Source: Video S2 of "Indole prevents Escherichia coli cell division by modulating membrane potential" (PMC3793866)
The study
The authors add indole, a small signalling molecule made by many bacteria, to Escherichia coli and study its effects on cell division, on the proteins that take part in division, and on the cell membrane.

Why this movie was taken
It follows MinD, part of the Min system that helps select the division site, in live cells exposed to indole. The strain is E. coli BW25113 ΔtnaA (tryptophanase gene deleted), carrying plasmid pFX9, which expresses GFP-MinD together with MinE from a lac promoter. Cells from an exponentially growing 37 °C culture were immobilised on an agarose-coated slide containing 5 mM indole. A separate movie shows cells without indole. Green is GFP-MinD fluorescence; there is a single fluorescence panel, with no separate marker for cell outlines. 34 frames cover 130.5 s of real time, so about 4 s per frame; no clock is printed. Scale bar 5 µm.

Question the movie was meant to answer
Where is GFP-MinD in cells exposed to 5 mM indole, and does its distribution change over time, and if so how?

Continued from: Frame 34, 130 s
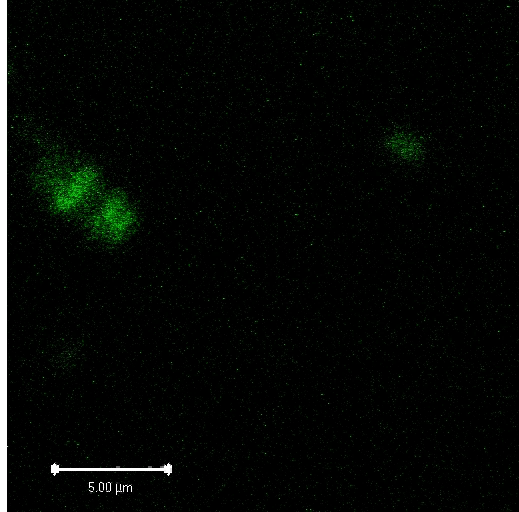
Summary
In untreated E. coli, MinD-ATP binds the inner membrane cooperatively and MinE triggers its release, sweeping MinD from pole to pole and leaving midcell most permissive for FtsZ assembly. In the indole-free companion movie, most MinD in a cell swaps ends every cycle of roughly 20-30 s. In this bright pair of patches at 5 mM indole, both stay filled for 130 s and neither empties into the other; the patch with the trailing signal always holds 48-60% of the pair's MinD. Within that patch, however, MinD moves across the band facing the dim zone: it is densest at one end at about 4, 40, 79 and 119 s and toward the other around 24, 59 and 107 s. The movement spans about a micrometre, has a period near 40 s and is incomplete, with 38-67% of the band's MinD in either half. The neighbouring patch keeps its densest point at one site. The gross brightening from 16 to 40 s, and the later fading, are shared by the distant cell and are probably mostly focus. Indole may lower membrane potential and so disturb MinD binding; that was not measured.

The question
GFP-MinD remains in both neighbouring patches throughout, often densest in a band facing the dim zone, and does not swap between the patches over more than four untreated cycles. Its distribution still changes: in one patch the two ends of the band alternate, slowly and shallowly, about every 40 s. So the normal large swap is absent between these patches, but MinD is not static, and the movie does not show that all oscillation has stopped. In the second indole movie, no cell shows a clear swap of ends either, though those cells also brighten together as focus changes. The distant cell here is too faint to judge. Without outlines, poles and membrane binding cannot be assigned. Comparison with the indole-free movie supports an effect of indole, but only a few cells are seen.

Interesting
First, MinD alternates between the ends of the band about every 40 s, while the neighbouring patch and distant cell show no comparable movement. I am fairly sure of the alternation, less sure of its cause. One end gains as the other fades, which suits release and rebinding better than a rigid shift, but a rocking cell is not excluded. A period of about 40 s has been reported for normal cells at room temperature (PMC2749335), so the slowing could partly reflect conditions. A membrane dye, recorded temperature and longer movies with and without indole would test this.

Second, the patches are about 2 µm across, twice the width of untreated cells and of the small distant cell in this field. The banded patch could be a cell lying crosswise, in which case its ends are poles and a weakened oscillation survives; or it could be part of a wide or overlapping cell. Crosswise oscillation is known in E. coli, but in cells sculpted wider than 3.5 µm (PMC4923923). My confidence in either reading is low. Phase contrast or a membrane dye would decide.

Third, MinD in the neighbouring patch stays densest at one site for 130 s, most sharply at 20-32 s. It could be a lipid domain, a constriction or an aggregate. I am fairly sure of the persistence, not of its cause. FRAP, a cardiolipin probe and an ATPase-deficient MinD would help.

